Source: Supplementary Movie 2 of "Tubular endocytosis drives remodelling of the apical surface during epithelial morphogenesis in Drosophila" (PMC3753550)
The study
The authors film living Drosophila embryos during cellularization, when the syncytial embryo is divided into a sheet of separate cells, and ask how the apical plasma membrane is remodelled and what part endocytosis plays in it.

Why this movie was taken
It is a control for the imaging method. An embryo co-expressing EB1::GFP (green), a protein that binds microtubule plus ends, and GAP43::mCherry (purple), a plasma membrane marker, is imaged by TIRF microscopy, which lights only a thin layer next to the coverslip (about 0.4 µm in focus). The view is face-on, onto the apical surface. No mutation or drug treatment is mentioned for this movie. Single panel, two-colour overlay, 286 frames; the frame interval and exact stage within cellularization are not given, and there is no clock in the frames. Scale bar 5 µm.

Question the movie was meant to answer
Are the GAP43-labelled membrane structures seen by TIRF outward protrusions of the cell or inward folds of the membrane, judged by where EB1 is found relative to them?

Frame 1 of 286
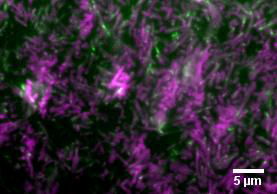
The apical surface of the cellularizing embryo carries far more plasma membrane than a flat cap needs. In earlier work this surplus appears as actin-rich villous protrusions, which dynamin- and Rab5-dependent endocytosis clears later in cellularization (PMC12839969). Beneath the membrane, centrosomes on the apical side of each nucleus organize microtubules, and EB1 rides their growing plus ends as short comets, with some EB1 free in the cytoplasm. EB1 therefore marks cytoplasm. An outward protrusion is a sleeve of membrane around cytoplasm, so EB1 that enters it should follow the rod, with extracellular space beside it. An inward fold encloses extracellular space, so EB1 should run alongside it rather than peak on it.

Here the surface is heavily elaborated: GAP43 picks out crowded rods and filaments, often one to a few micrometres long, gathered into dense patches, with no clear cell outlines. EB1 appears as small dots and streaks and, more faintly, along most of the rods themselves, while the membrane-poor gaps hold only scattered spots. At the edge of one gap, EB1 streaks converge on a point, possibly microtubules splaying near a centrosome. The gaps may be smooth membrane or surface lying beyond the thin TIRF layer. EB1 along the rods leans toward protrusions, but one frame cannot show growth, and microtubules beneath the rods could mimic it.

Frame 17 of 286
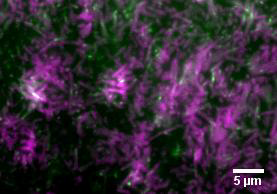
The apical membrane is rearranging within regions that stay put. The brightest GAP43 patches hold their places, while the rods inside them change angle and neighbours: the compact central cluster goes from a zigzag to a stack of roughly parallel rods, and a slender filament now reaches across the edge of the membrane-poor gap. Such mobility suits flexible, probably actin-supported villi bending or turning over against the overlying envelope, though mobile folds could also shift like this.

EB1 changes faster. Most dots and streaks do not persist, as expected if growing plus ends enter the thin layer briefly and then leave or stop growing. The convergence at the gap's edge soon loosens into a hazy, speckled EB1 area, which weakens my centrosome suggestion, although a focus just below the layer remains possible. EB1 continues to follow the GAP43 rods, most strongly in the left patch, where the EB1 pattern splays and regroups with the rods; only a few spots lie in the gaps. EB1 that moves with the rods leans toward cytoplasm inside protrusions, though microtubules pressed close beneath them are not excluded.

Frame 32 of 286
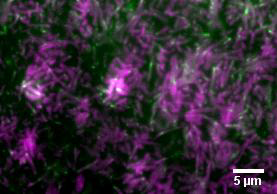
The apical membrane keeps reshuffling its projections faster than it relocates its dense patches. The central cluster's stacked rods first thin out, then draw into a compact, brighter mass that lasts to the end of the interval. Rods may be bunching together, or that surface may be pressing closer to the coverslip, which would brighten it without adding membrane. Below it, rods briefly radiate from a shared centre like a star before it dims, as splaying villi might, though radiating folds are possible too.

EB1 now forms a bright elongated streak in the membrane-poor channel between the central cluster and the large patch beside it, probably a microtubule end growing in cytoplasm just under the surface. In the left patch, however, EB1-GAP43 overlap lasts throughout while its rods bend and rearrange. A single passing comet would not linger this way; repeated arrivals, or unbound EB1 in cytoplasm close to the glass, are likelier. Protrusion versus fold remains undecided.

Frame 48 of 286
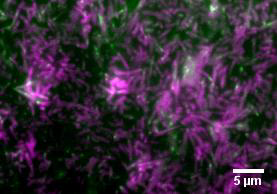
The apical membrane keeps remodelling within its patches, and EB1 now follows some of the projections. In the left patch, slender GAP43 rods that overlap EB1 regroup into a small fan meeting at a pointed tip outside the patch. EB1 that keeps the outline of moving rods is probably in their cytoplasm, as expected for outward protrusions; the space inside an inward fold would exclude it. Microtubules lying directly beneath the rods could still look similar.

In the large right patch, membrane briefly rings an EB1-poor hollow, which then fills with rods, probably neighbours leaning in. Just beside it, a hazy area carrying both markers persists and its EB1 strengthens, perhaps cell body cytoplasm pressed closer to the glass. A rod several micrometres long at the patch's lower edge stays over the gap and ends up hooked, so it is flexible.

The EB1 streak in the channel faded in place instead of advancing, which weakens my reading of it as a single growing end.

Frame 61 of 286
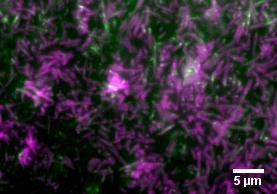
The apical projections now regroup across several micrometres. Above the left patch's EB1-bearing fan, a loose field of fine GAP43 rods thins, then gathers into a thick bundle, opening a membrane-poor gap beneath it. This qualifies my view that dense regions stay put: the compact clusters do, but looser ones redistribute. Neighbouring villi folding over and sticking together could produce this without new membrane, though rods entering or leaving the thin layer could contribute.

The fan loses its sharp tip and dims in both markers by about a quarter, while EB1 still outlines the rods that remain. Both signals falling together suggests that the rods carry their EB1 with them and have partly left the thin layer, which fits cytoplasm inside protrusions. EB1 overlap also flares briefly inside the central cluster, then reappears at its lower edge, probably successive arrivals.

Beside the large right patch, the hazy EB1-rich area persists, supporting a stable cytoplasmic region near the glass over a passing comet. The hooked rod loses its hook and shortens, but a straight rod a few micrometres long stays at the gap's edge, with EB1 along it as well as GAP43.

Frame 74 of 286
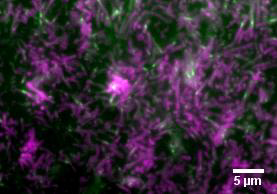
The apical projections of the right patch align, and EB1 follows them. GAP43 rods line up into long, nearly parallel strands; their EB1 is dim beside the flares elsewhere, but it peaks on each strand and falls in the spaces between. Around inward folds, those spaces would be cytoplasm and the strands would enclose extracellular fluid, the opposite of this pattern. EB1-bearing strands separated by EB1-poor spaces therefore favour outward protrusions containing cytoplasm, with extracellular space between them, although microtubules hugging the membrane beneath could contribute.

At the head of these strands, the persistent hazy area dims, then resolves into two sharp EB1 streaks forming a V. This supports cytoplasm close to the glass, probably beneath smoother membrane, with microtubules growing into it. A fainter EB1 haze waxes and wanes in the membrane-poor gap below, so some gaps also overlie cytoplasm.

The bundle above the left patch has loosened, so that gathering was reversible. The left fan becomes a few thick rods with EB1 mainly at their outer end, while short EB1-positive rods splay from the central cluster.

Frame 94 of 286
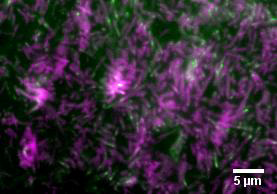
The cell body appears to press against the glass at a few lasting sites, where microtubule ends keep visiting, while the projections around them keep turning over. At the head of the parallel strands, the two sharp EB1 streaks become spots and vanish, leaving a smooth haze of both markers. EB1 then brightens again as a short bar within the haze, toward its upper end. Renewed EB1 in one persistent area supports repeated plus-end arrivals into cytoplasm beneath fairly smooth membrane.

The EB1 haze in the gap below also persists, with a brief bright spot, and ends as a better-defined, EB1-rich wedge that also carries weak GAP43. A slender rod lies across the gap for much of this time. Its EB1 is weak but still higher along the rod than beside it, and the strands above, which shift and curl, also carry EB1 along their length. Rods standing clear of the dense patches with EB1 along them fit thin protrusions that contain a little cytoplasm.

The central cluster opens into radiating rods, and the left fan splays, then gathers into a curved bundle. Both keep EB1 along many of their rods, so microtubules within or close beneath those rods remain possible.

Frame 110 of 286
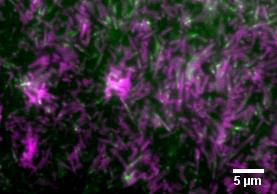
The cell body's contact with the glass is giving way at one site while it holds at another. In the gap below the parallel strands, the EB1-rich wedge fades over the interval. Its weak GAP43 haze goes too, leaving only dim, diffuse EB1. Joint loss suggests the surface withdrew from the thin TIRF layer, so I was wrong to count this gap among the lasting contact sites. At the head of the strands, by contrast, the haze persists, and EB1 streaks flare early, dim and partly return, as repeated plus-end arrivals would.

Two slender, straight rods, one extending from the central cluster and one at the gap's edge, become distinct and carry both markers along much of their length. A comet would mark mainly one end, so this probably reflects EB1 in cytoplasm inside protrusions, although a microtubule beneath could mimic it. These isolated rods show clearly what the crowded strands show more dimly: EB1 follows the membrane rod and drops beside it.

The central cluster compacts again, while the left fan keeps EB1 mainly at its outer end.

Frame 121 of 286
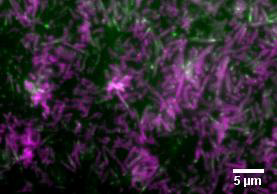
A microtubule plus end appears to travel along a straight membrane process at the surface. Above the parallel strands, a bright EB1 point advances about 3 µm in one direction, roughly 0.3 µm per frame at first and then more slowly, while a straight line roughly 5 µm long comes to carry both markers, with EB1 brightest at the advancing end. GAP43 brightens at that end too, so the microtubule probably grows inside a slender protrusion or pushes one ahead of it; growth just beneath the membrane, or EB1 light leaking into the GAP43 signal, could look similar.

The two slender rods from the last note have different fates. The rod reaching out of the central cluster stays straight and in place. Its EB1 dims relative to GAP43, then recovers, so EB1 content varies within a stable rod, or beneath it. The gap-edge rod bends, breaks into speckles and gives way to a GAP43-rich tangle, perhaps neighbouring villi collapsing onto it. The central cluster shrinks to about half its area, by splaying or by partly leaving the thin layer.

Beside the right patch, by contrast, a short EB1 streak stays put for over half the interval, then vanishes. The gap's haze does not return, though brief EB1 specks show cytoplasm remains detectable there.

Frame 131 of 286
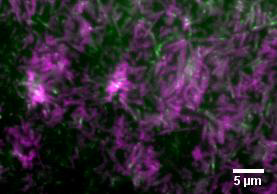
The apical projections rearrange around a cell-body contact that microtubule ends keep visiting. At the head of the parallel strands, EB1 flares as a sharp spot, lengthens into a streak, then softens to haze, while the strands bow into nested arcs around it. The cell body may be bulging toward the glass and pushing villi aside, though arcs could also be folds ringing a dome.

On the straight line above, the EB1 point reaches the far end, EB1 spreads along the length, and then most of it fades while a fainter GAP43 line remains. The membrane structure therefore outlasts its EB1, consistent with a microtubule that grew inside or beneath a protrusion and then stopped growing. As that EB1 fades, a forked EB1 streak with comparatively little GAP43 brightens in the channel beside the patch, probably plus ends growing close to the surface there.

The left fan compacts and brightens with EB1 overlap, and the central cluster regrows from its small core, so its shrinkage was reversible. Its straight rod becomes less distinct. EB1 still peaks along the rods rather than between them, which favours protrusions.

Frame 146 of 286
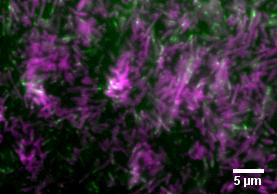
The apical projections realign again, and the right patch changes most. Its nested arcs soon break up into oblique, roughly straight strands, one of which passes through the EB1 haze. EB1 there changes from haze into streaks along the strands' upper halves, with GAP43 dominating below. The arcs were therefore short-lived, which weakens my idea of a cell-body bulge pushing villi aside, although cytoplasm still seems to lie close to the glass there.

The left fan lengthens into a slanting bundle with EB1 concentrated near its upper end. Beside it, a hollow opens and loses both markers, probably because that surface left the TIRF layer.

Above the hollow, an EB1 streak with little GAP43 shifts roughly a micrometre toward the left patch while keeping its shape, at about the pace of the EB1 point that ran along the straight line. This fits a growing plus end better than the earlier stationary streaks did. EB1 specks also appear at the central cluster's lower edge. An isolated plus end near the surface does not by itself separate protrusion from fold; the stronger clue is that EB1 runs along the oblique strands and is lower in the spaces between them.

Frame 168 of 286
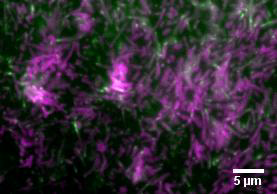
The apical projections in the right patch go from order to disorder while microtubule ends make another visit beneath them. The oblique strands first pack into a dense parallel array. EB1 then flares at its head, extends into branching streaks, contracts to spots and returns to haze. By the end the array has loosened into shorter, crossing rods around small hollows, probably villi tipping apart. EB1 returning to this site while the membrane around it reorganizes again fits cytoplasm that stays close to the glass.

Below and beside this patch, a smooth, GAP43-rich area appears and persists with little EB1. Smooth membrane near the glass therefore need not have plus ends beneath it, so absence of EB1 alone cannot identify a fold.

The central cluster rounds up, gains EB1 overlap, then becomes a stack of rods with EB1 mainly just outside its lower edge. Rods partly refill the hollow beside the left fan, so that loss was reversible. A sharp EB1 streak also appears in the membrane-poor area below it, with a weaker GAP43 streak at the same place. It is probably a plus end in or under an isolated projection, rather than EB1 in bare cytoplasm.

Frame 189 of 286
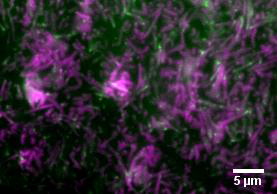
The cell body's contact at the head of the right patch keeps receiving microtubule ends while the projections below it shorten and scatter. EB1 flares there as a compact spot, then tapers to a point at the haze's lower end and fades to smooth haze, another visit to the same site. Nearby, EB1 streaks lie along one side of a GAP43 bundle, as plus ends within or beneath only some of its rods would.

The smooth area I called EB1-poor gains EB1 midway, then gives way to a branching bundle. Its lack of EB1 was temporary, so plus ends can reach cytoplasm there.

At the lower edge of the field, a bundle opens into rods meeting at an EB1-marked point, then curls into an arc around haze. The left fan condenses into a smooth wedge carrying both markers as the hollow beside it reopens, probably villi packing together or surface pressing closer to the glass. Where single rods can still be resolved, EB1 follows them, as cytoplasm inside protrusions would; packed bundles are too dense to tell.

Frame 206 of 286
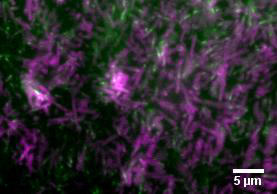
The cell body's longest-lasting contact with the glass now seems to be giving way, and slender projections show where it was. At the head of the right patch, the smooth haze carrying both markers first lengthens, then fades by about a quarter in both. By the end a straight rod with EB1 along it and paler oblique strands cross its place. The surface has probably withdrawn slightly, letting villi lean in, so this contact, which I treated as stable, is long-lived rather than fixed. Folds replacing a flat area are less likely, because EB1 peaks on the new rod and drops beside it.

EB1 specks gather in the membrane-poor gap below, showing cytoplasm within reach there without rod-shaped membrane. Next to it, the arc at the lower edge opens into a bundle that extends into the gap.

The left wedge loosens into a small loop, with EB1 sharpened into a streak along one side, as a microtubule end inside or beneath bundled villi might appear. In the channel, EB1 flares as a fork, then overlaps a short rod.

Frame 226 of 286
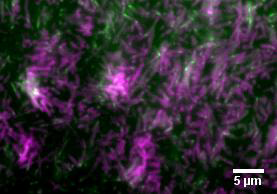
The cell body's contact at the head of the right patch re-forms, and microtubule ends return to it, so I was too quick to say it was giving way. Smooth haze carrying both markers first spreads back over the site. EB1 then appears as an oblique streak, softens, and sharpens into spots beside the strands. This fits cytoplasm that moves slightly away from the glass and back.

The bundle at the lower edge curls into a tall loop around a paler interior, then condenses into a thick, GAP43-rich, bent mass with weak EB1 except for haze near its foot. Villi folding over and sticking together could do this, though a fold rim could look similar. Above it, a small tent of smooth membrane forms and persists, with EB1 mostly along its edges.

The left loop reopens into splayed rods with EB1 concentrated at their upper end, while the crossed rods beside it disperse early. EB1 remains dim in the gap beside the condensed bundle. EB1 differs from one bundle to the next, so some rods hold, or lie over, more of it than others.

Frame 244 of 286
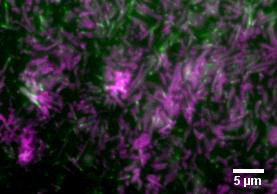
The apical membrane undoes one gathering of projections as it builds another a few micrometres away. The bent mass at the lower edge straightens into a narrow column, then thins and breaks into a small knob with scattered rods, so this condensation was also reversible, as loosely adhering villi would allow. Meanwhile, the lower part of the right patch fills with GAP43 and its strands taper to a pointed tip over the gap. Villi leaning together could do this, though membrane moving closer to the glass may contribute. The tent of membrane between these sites collapses into a small patch with both markers, so it was less lasting than I implied.

In the channel, an EB1 spot lengthens into a streak and dims, probably a plus end growing close to the surface. Diffuse EB1 also persists in the gap as the membrane beside it reorganizes, which shows cytoplasm within reach but does not separate protrusion from fold. The left fan keeps strong EB1 along its outer rods as they splay, so the EB1 is probably inside them, although microtubules just beneath are not excluded.

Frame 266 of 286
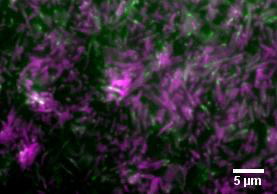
The apical projections in the right patch gather again and then loosen, so its new compact form was also reversible. GAP43 strands first concentrate in its lower half. A slender rod becomes distinct at its lower edge, angled over the gap, with EB1 along its whole length and less EB1 beside it. It outlasts the gathering, while the patch around it spreads into shorter, crossing rods. A lone rod reaching over the gap with EB1 along it fits a protrusion filled with cytoplasm. The small patch with both markers beside it flares and fades, then disperses.

At the head of the patch, the smooth haze gives way to long, nearly parallel strands that carry EB1 along with GAP43, several of them brightly. The surface probably withdrew again as villi leaned in, although microtubules beneath could supply that EB1.

The central cluster goes from a rounded mass to stacked rods, ending with EB1 overlapping two parallel rods at its lower edge. The left fan loses its sharp outer EB1 streak and condenses around EB1-rich spots. How much EB1 each rod shows varies widely, as a sparse supply of plus ends entering narrow protrusions would produce.

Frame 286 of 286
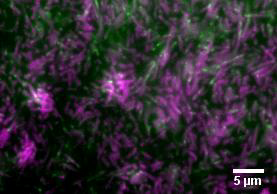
The apical projections keep regrouping to the end of the movie, with microtubule ends arriving among them. Between the central cluster and the right patch, a compact GAP43 knob stretches into a tapered bundle and gains EB1. An EB1 streak with little GAP43 then brightens at its foot, and slender rods carrying both markers take its place. Plus ends probably grew near the base of the bundle and then into its rods, though rods leaning over EB1 beneath them could look the same.

The right patch's lower half gathers again around smooth haze, and the rod angled over the gap is lost into it, before the mass loosens. The central cluster's two EB1-overlapping rods persist for most of the interval, then break into short, splayed pieces. The left fan compacts, with EB1 along its outer edge.

Across the movie, EB1 peaks on about 96% of sampled GAP43 rod sections, from first frame to last, and falls in the spaces beside them. Membrane sleeves around cytoplasm predict this, whereas folds enclosing extracellular fluid do not. Together with flexible, reversible bundling it favours outward protrusions; the thin layer still cannot separate EB1 inside a rod from EB1 hugging it from below.

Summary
The apical surface of the cellularizing embryo stores surplus membrane in slender, flexible projections, and EB1 reaches along most of them. GAP43 shows rods turning over from frame 1 to 286 without obvious net flattening. The paper's longer GAP43 movie has short projections early, rods this long around its middle and a flattening surface late, so this movie probably covers a short mid-cellularization stretch.

The left and central clusters keep their positions even as their rods regroup; the central one halves in area by frame 121 and recovers by 131. In the right patch, rods form parallel strands (frame 74), nested arcs (131) and a dense array (about 146–168), then scatter (189). Another bundle condenses by frame 226 and breaks up by 244. Neighbouring villi probably lean together and separate, although movement through the thin TIRF layer contributes.

EB1 repeatedly brightens at the head of the right patch. The smooth haze there is replaced by rods by frame 206, returns by 226 and gives way again by 266, as expected if the cell surface shifts slightly relative to the glass.

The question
Most likely outward protrusions. EB1 peaks on about 96% of GAP43 rod cross-sections and falls beside them, against 51% when the two signals are taken from different times; most (87%) still peak after allowing for some GAP43 signal leaking into EB1. Isolated rods across gaps show it too, weakly near frame 94 and clearly near 256. A protrusion is membrane around cytoplasm, so EB1 should follow it; a fold encloses extracellular fluid, so EB1 should run alongside.

The limits are resolution and depth: EB1 hugging a rod from below would look the same, and EB1 spots in gaps do not separate the two readings. Elongated shape alone is no guide, because secreted GFP in another movie of the paper shows inward tubules micrometres long just below the surface.

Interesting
First, the left and central clusters persist throughout while their rods rearrange. They lie about 13 µm apart, whereas cells in the subapical movie are roughly 7–8 µm across, so they are not one per cell. They could mark a local actin or membrane domain, or simply surface closest to the glass. Persistence is clear; cause is uncertain. Varying the TIRF angle and adding actin and cell-outline markers would separate these.

Second, rods bundle, align and separate reversibly (74, 131, 226–244). This could reflect adhesion between villi, actin-driven bending or fluid movement between surface and envelope. I am fairly sure of the regrouping, not its cause. Imaging actin with tracer beads in that fluid, then acutely inhibiting actin, would test it.

Third, an EB1 point runs about 4 µm along a straight line carrying GAP43 (109–123), and about a quarter of the EB1 spots followed for six or more frames move straight for over a micrometre, against about 2% of GAP43 spots. Plus ends may enter or extend slender protrusions, or run just beneath the membrane, and some EB1 light may leak into the GAP43 signal. Directed movement is fairly sure, growth inside protrusions a guess. A uniform cytoplasmic marker, single-label controls and acute microtubule depolymerization would test it.

Fourth, EB1 revisits the head of the right patch (61, 131, 189, 226). A nearby centrosome might direct plus ends there, or close contact might make ordinary arrivals visible. Recurrence is moderately sure, targeting a guess; a centrosome marker would help.

